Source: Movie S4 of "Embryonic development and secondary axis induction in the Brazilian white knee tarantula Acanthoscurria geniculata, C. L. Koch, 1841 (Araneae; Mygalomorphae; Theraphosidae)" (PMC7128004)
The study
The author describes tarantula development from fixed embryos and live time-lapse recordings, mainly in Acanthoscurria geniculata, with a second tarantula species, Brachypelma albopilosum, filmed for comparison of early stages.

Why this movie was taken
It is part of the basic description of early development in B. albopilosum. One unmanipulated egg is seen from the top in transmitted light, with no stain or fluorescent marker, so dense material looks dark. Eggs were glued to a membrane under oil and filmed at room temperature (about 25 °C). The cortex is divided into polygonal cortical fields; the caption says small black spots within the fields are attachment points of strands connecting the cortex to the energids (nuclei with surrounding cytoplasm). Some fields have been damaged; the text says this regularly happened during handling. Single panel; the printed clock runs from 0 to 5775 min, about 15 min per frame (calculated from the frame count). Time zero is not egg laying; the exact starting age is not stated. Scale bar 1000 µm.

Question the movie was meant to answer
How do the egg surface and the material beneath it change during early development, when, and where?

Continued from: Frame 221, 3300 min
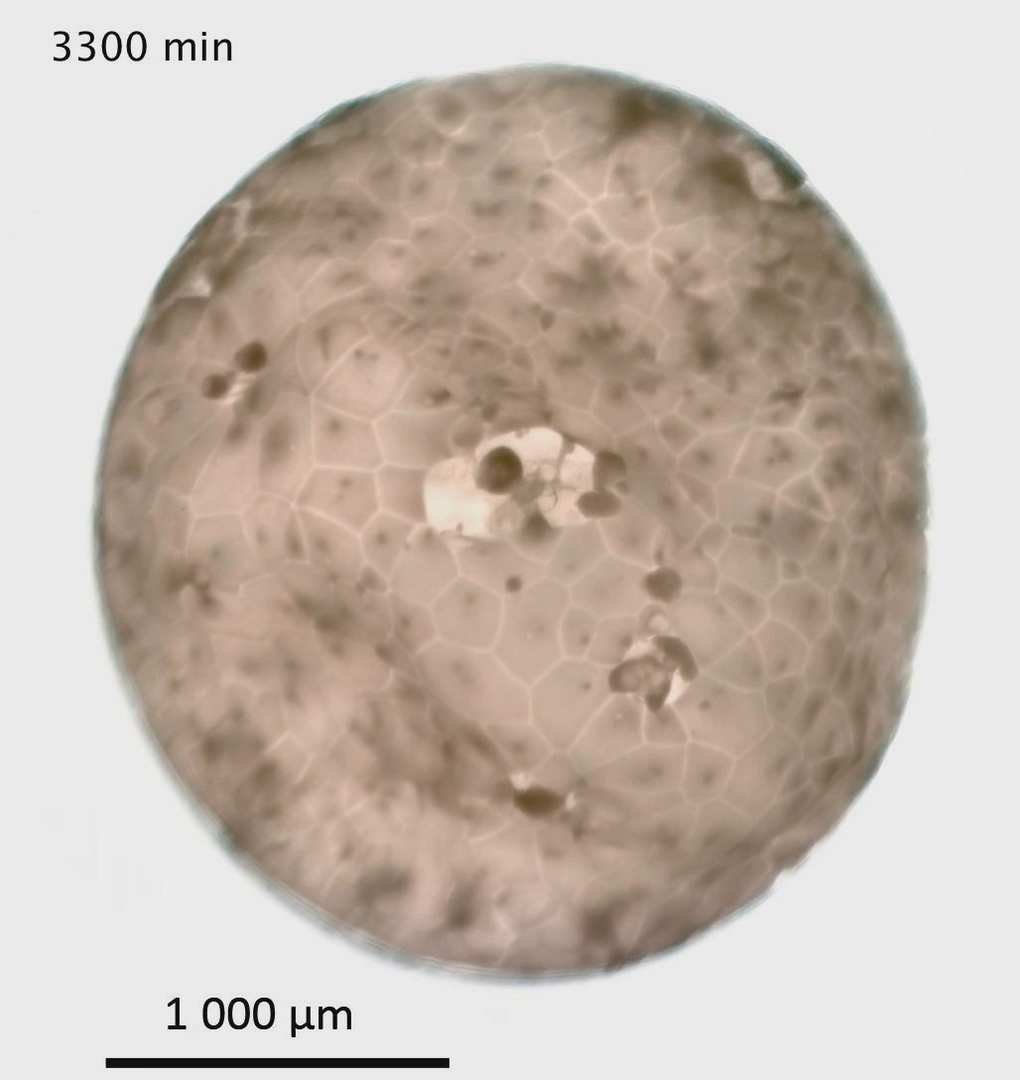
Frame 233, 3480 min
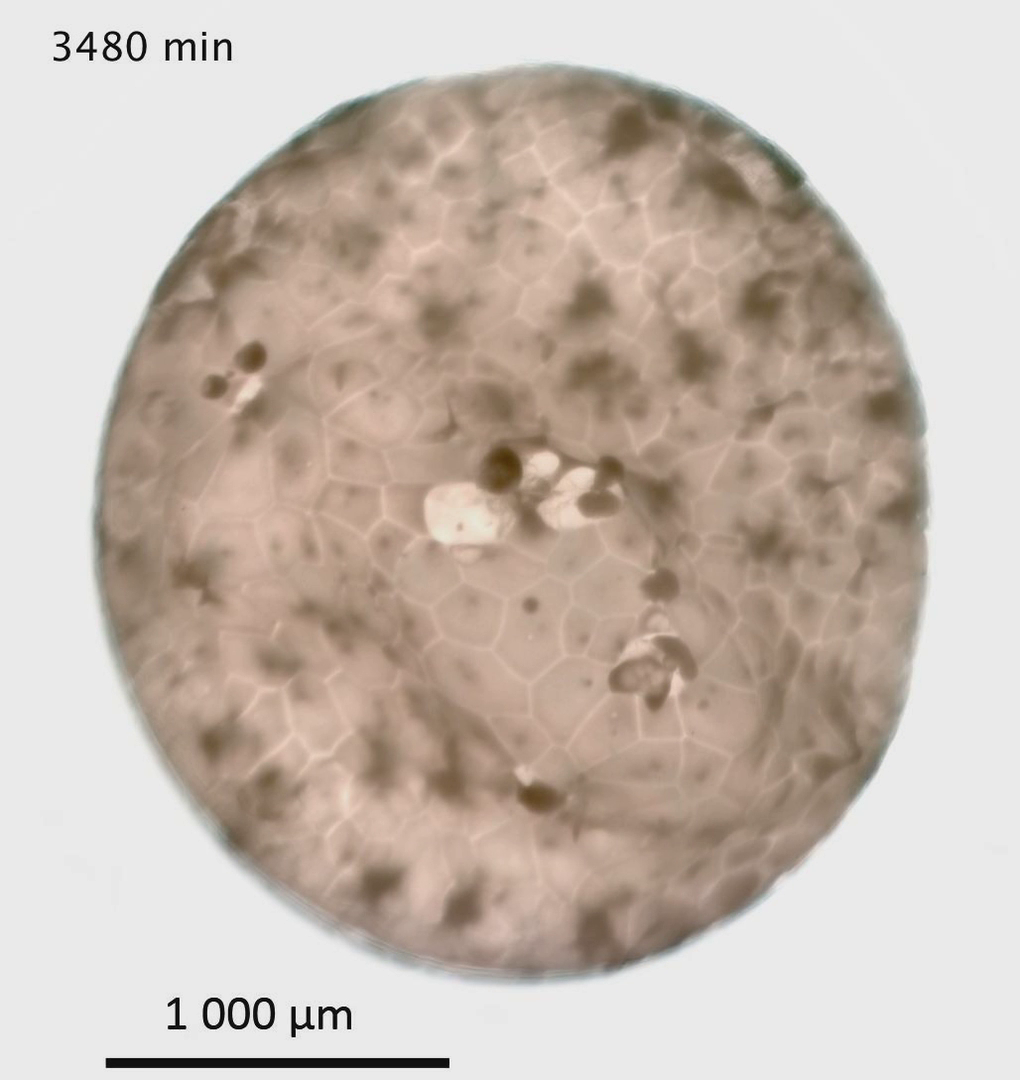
The egg's contraction ebbs at the lower left, and the dense material beneath the cortex stands out as discrete, roughly star-shaped clumps. Lower-left fields slow to about 5 µm per hour or less, while upper fields still drift inward at about 20–30 µm per hour, and the right margin of the lower half joins in more slowly. The ragged patches in the upper half tighten from about 3390 min, and by 3480 min similar clumps lie along the right side, lower left and bottom, often a few hundred micrometres apart. Each spans several fields whose pale borders run across or around it, so the clumps are probably below the cortex. Energids at the yolk surface, drawing in cytoplasm along radiating strands, would fit this shape and spacing; similar stars mark arriving energids in side views of this species from the same study. Aggregating yolk remains possible, as no nucleus is resolved.

Sharp borders are visible again at the lower left, so the fields that were squeezed there have persisted or re-formed.

The large fields below the central wound stay free of clumps, while streaks now line their right flank too, where narrowed fields bunch against them. Dense material narrows that wound from above and builds up at its right edge, and the small dense body below drifts another 0.08 mm or so, suggesting continuing movement or tension rather than healing.

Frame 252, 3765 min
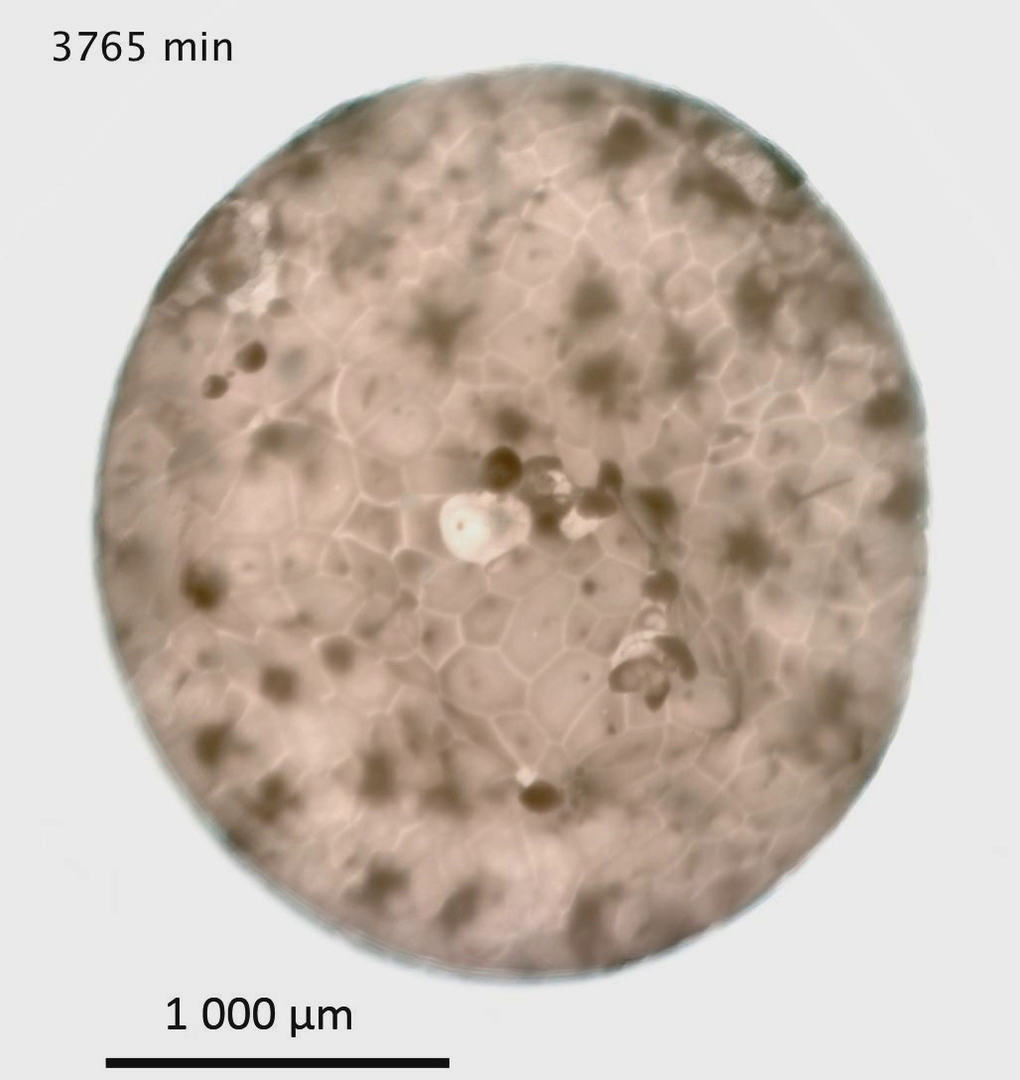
The egg resolves its remaining dense streaks into separate clumps, extending the gathering seen by 3480 min. Along the left flank of the large central fields, the piled-up material breaks into compact, rounded clumps, clear by about 3675 min, and intact field borders reappear where it had been. Upper clumps mostly keep their star shape and position, with a few new ones beside and above the central wound. Energids drawing in cytoplasm and yolk along their strands would explain why clumps form locally and then stay put, but no nucleus is resolved and yolk aggregation alone is not excluded.

The small dense body moves about 0.18 mm, mostly before 3570 min, crossing beneath or over fields that hold still, so it is probably loose material rather than a strand attachment. The central wound's left opening rounds up while its right side fills with dense material. Between 3720 and 3765 min, a larger opening appears near the upper-left margin as the older gap beside it closes, perhaps because local tension was released.

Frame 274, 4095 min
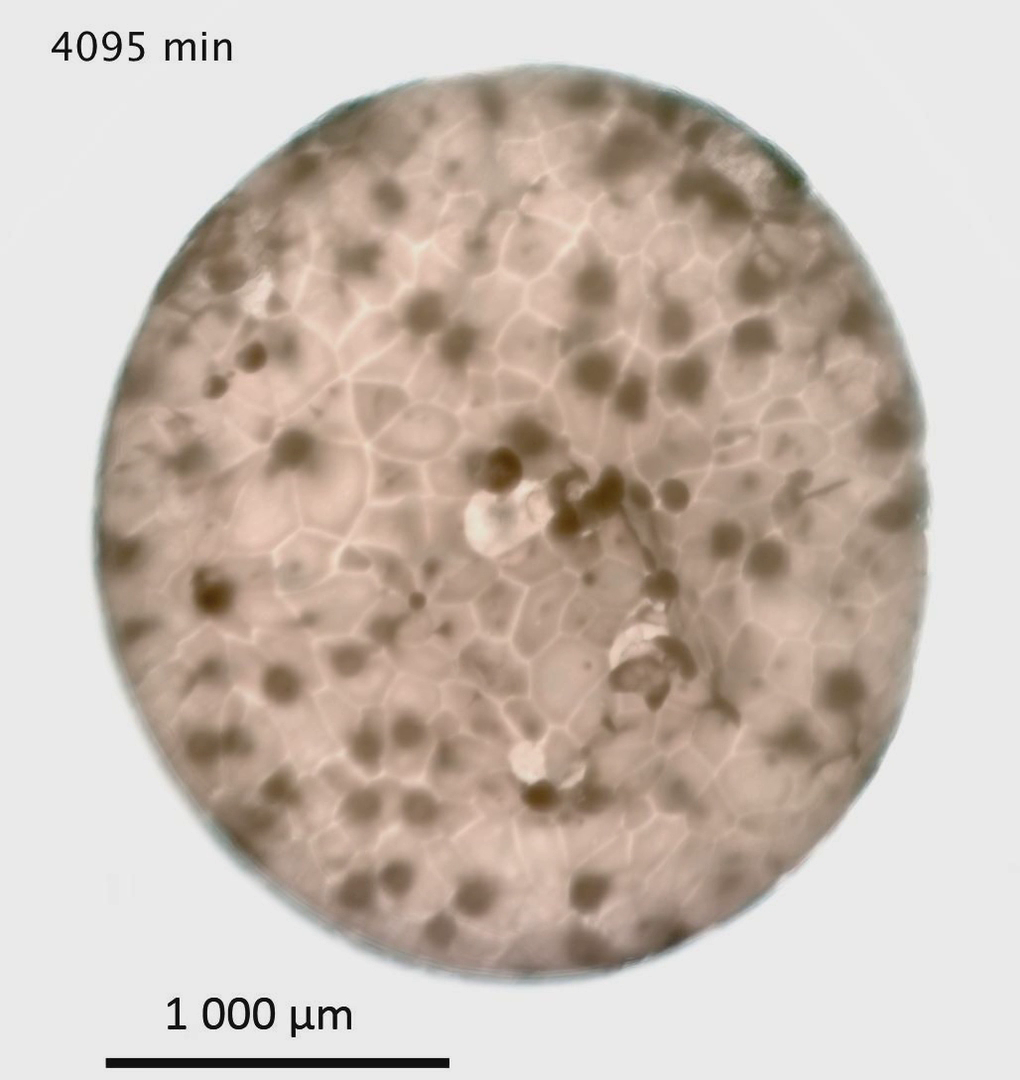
The egg's dense clumps now round up and, in many places, become neighbouring pairs, the strongest sign so far that each surrounds an energid. The star-shaped arms withdraw from about 3825 min. By 3990 min, two blurred clumps below and left of the large central fields have given way to four compact ones, and single clumps in the upper half and right of the central wound are replaced by pairs roughly 120–150 µm apart. Nuclear division followed by separation of the daughters' cytoplasm and yolk would explain this local doubling better than yolk aggregation alone. It is not fully synchronous, as several lower-left clumps stay single, and unseen clumps could also rise alongside visible ones. No nucleus or complete cell outline is resolved.

Cortical borders sharpen as the dense haze clears, especially at upper left, so the pale network remains as the clumps multiply beneath it.

The central wound's left side narrows, while the lower wound's small gap above its dense body widens, clearly from about 3885 min. A large central field also shrinks and darkens after 4035 min, so local collapse continues.

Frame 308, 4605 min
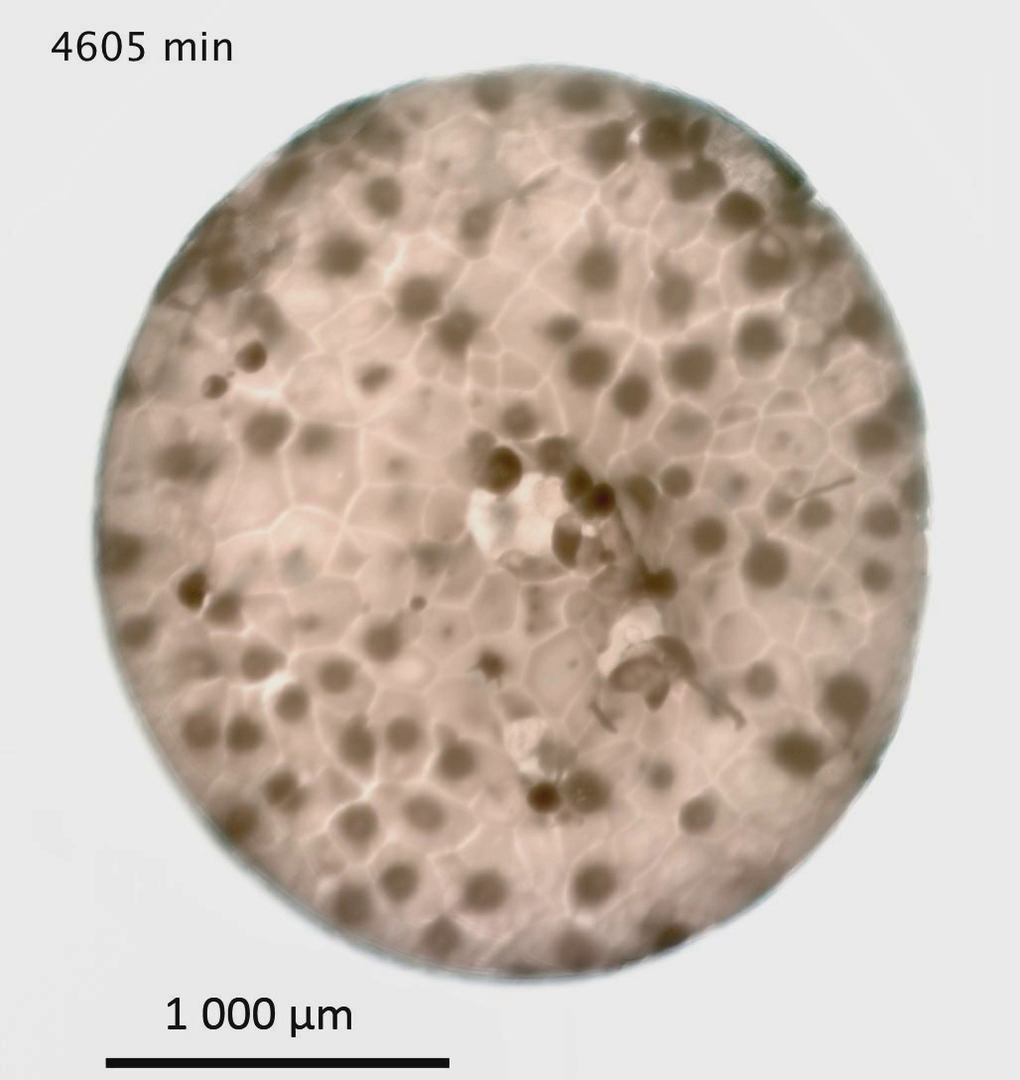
The egg's presumed energids settle at the surface as compact, rounded bodies, while laggards complete the doubling seen by 4095 min. Most upper and lower clumps stay put and gain sharper outlines. Left of the central wound, however, one star-shaped clump spreads and blurs by 4350–4440 min, then gives way to two bodies about 145 µm apart by 4515 min; a single lower-left clump becomes a similar pair. This replacement in place supports asynchronous energid division, though no nucleus is resolved. Additional clumps sharpen near the right margin, possibly by rising from deeper yolk. Pale borders frame several clumps, but whether these are cell boundaries is unclear.

Local collapse continues alongside this. Two fields above and left of the central wound darken by 4185 min; one then fades while the other shrinks to a small dense body. Another below condenses into a spiky remnant by 4350–4440 min. The central wound widens rightward as its dense contents separate, whereas the upper-left opening closes, so neighbouring cortex or underlying material can still cover some gaps.

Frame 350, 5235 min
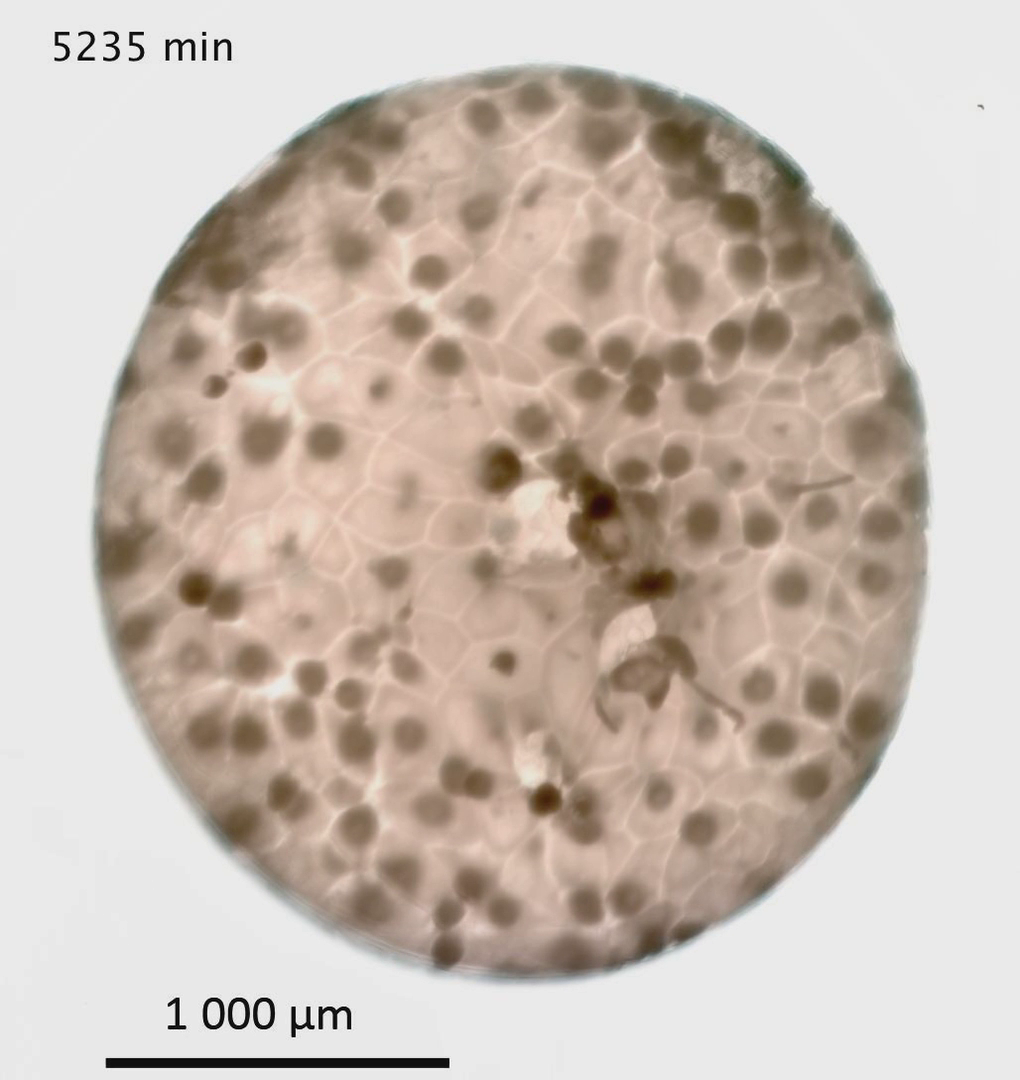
The egg's presumed energids go through another round of division, spreading from region to region rather than all at once. Two large clumps near the lower-right margin lead: one stretches by about 4695 min and is double by 4755 min, and the other follows, so that both are pairs by about 4815 min. A clump right of the central wound blurs next, becomes a dumbbell by 4920 min and then two bodies that end about 190 µm apart; two clumps at the upper right elongate at the same time and are separated by 5025 min. Many clumps in the upper centre, lower left and bottom follow by 5115–5235 min, usually leaving two smaller bodies. The blur, elongation and separation in place argue strongly against yolk aggregation alone, although nuclei remain unseen.

The late-dividing pair left of the central wound is still undivided, as expected if each lineage keeps its own timing. Several upper clumps are blurred or elongated and may be next. Pale borders run around or between many daughters, but whether these are cell membranes is unclear.

The dark, sharp-edged bodies at upper left neither split nor move, supporting their reading as inert debris. The central wound narrows from its left and the lower one also shrinks, so these two gaps are closing for the moment.

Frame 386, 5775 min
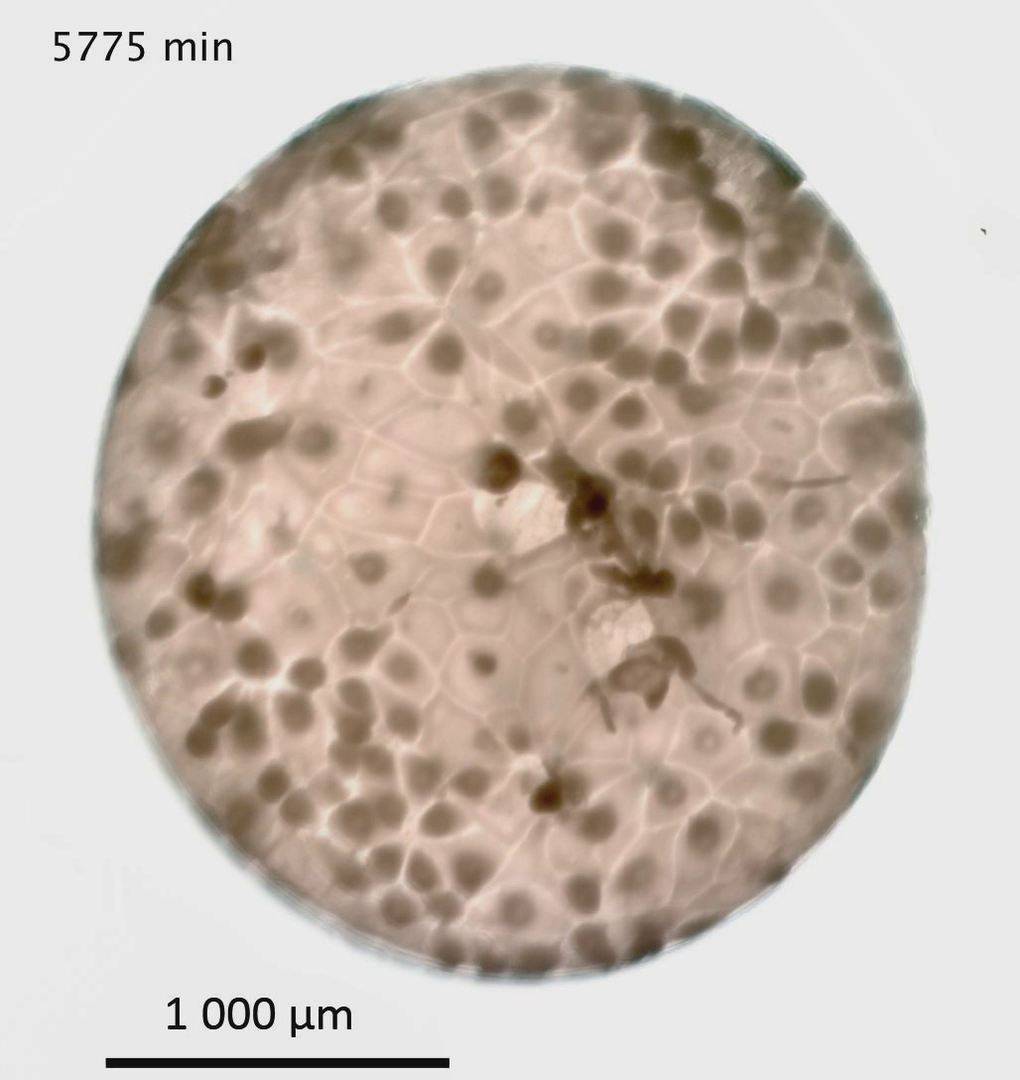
The egg's presumed energids complete most of the division round seen at 5235 min and now resemble an early blastoderm. Blurred, elongated bodies in the upper centre separate into daughters by 5415 min, as two above and to the right of the central wound become four. The lower left follows in patches, mostly by about 5595 min, leaving bodies roughly 100 µm apart, though a few near its margin are still splitting at the end. One of the late pair left of the central wound blurs by 5595 min and then elongates, about 18–19 h after that pair separated. Pairs in the upper half took a similar time, so lineages probably run cycles of similar length and simply stay out of step.

Many daughters fit snugly within angular pale outlines at lower left and upper right, so the surface is probably partitioning around individual energids. Whether membranes fully enclose them cannot be seen. The large central fields stay sparsely populated. In side views of this species from the same study, energids reach the surface only in the lower two thirds of the egg, so a sparse area around the top may be normal rather than a result of damage. No germ disc is evident, so crowding elsewhere reflects uneven arrival and local division rather than demonstrated patterning.

The lower wound nearly closes, but the lobed wound and the central wound's left edge widen, so local damage has not ended.

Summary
The spider egg begins as a yolk mass under a cortex divided into polygonal fields, reportedly tied by strands to energids below. By about 705 min most intact fields have lost their pale yolk bodies and hold central dark spots, probably strand attachments. This first bout of change starts on the right flank at about 400 min. Spots rearrange again at about 960–1250 min, also from the right, and more diffusely at about 1700–2150 min, while most borders hold. From about 3000 min the cortex itself moves: lower-left and then upper-right fields slide toward the centre at up to 45–60 µm per hour and bunch into dense streaks around the still central fields, most likely the contraction known from side views of this species. Star-shaped clumps, probably energids with yolk and cytoplasm, stand out behind the moving fronts by 3480 min. By 4095 min they round up and many are replaced by pairs; laggards follow by about 4515 min. A second, regionally staggered round starts near 4700 min and is almost complete at 5775 min, leaving smaller bodies, many in angular outlines resembling an early blastoderm. Damaged fields collapse individually throughout, and some gaps later narrow. Nuclei are never resolved, so energid identity rests on behaviour.

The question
The movie answers this partly. It shows clearly that the surface keeps a polygonal pattern while its contents change: irregular fields with pale yolk bodies (0 min), fields with central spots (1605 min), fields pulled inward with streaks and ragged clumps, first at the lower left and then in the upper half (3000–3300 min), rounded, often paired bodies (4095 min) and crowded smaller bodies (5775 min). The large fields below the central wound move least and stay sparsely populated, which fits the energid-free upper cortex described for this species. It does not show the nuclei, their ascent through yolk, whether the contracting cortex sinks, or whether membranes enclose each body. One damaged egg of unknown starting age, seen from above, cannot establish normal timing or patterning.

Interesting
1. Presumed energids divide in regional patches, and a late pair left of the central wound stays late in the next round, with about 18–19 h between its divisions, much as for earlier pairs in the upper half. Lineages may therefore share a cycle length but keep their offset once cytoplasmic territories separate. I am fairly confident of the asynchrony, less of inheritance. Live nuclear labelling with lineage tracking would test it.

2. The contraction starts at one margin, then the opposite one, and converges on fields that hold still. Either the cortex pulls itself in, or energids arriving first at those margins trigger it locally; for the related species *Acanthoscurria geniculata*, the author reports that energids reach and fuse with most cortical fields as contraction begins. Later bodies sit within angular outlines, so fields may become cell boundaries. Confidence is good for the movement, low for its trigger. Actin, membrane and nuclear labelling together would decide.

3. Fields collapse individually while most neighbours hold, and some gaps later narrow. The borders may be mechanical barriers that confine damage, though material moving beneath, and the contraction itself, could mimic closure. Confidence is moderate for confinement, low for repair. Ablating single fields by laser, with actin and membrane labelling, would test both, and would show whether damage adds to the sparse central region.

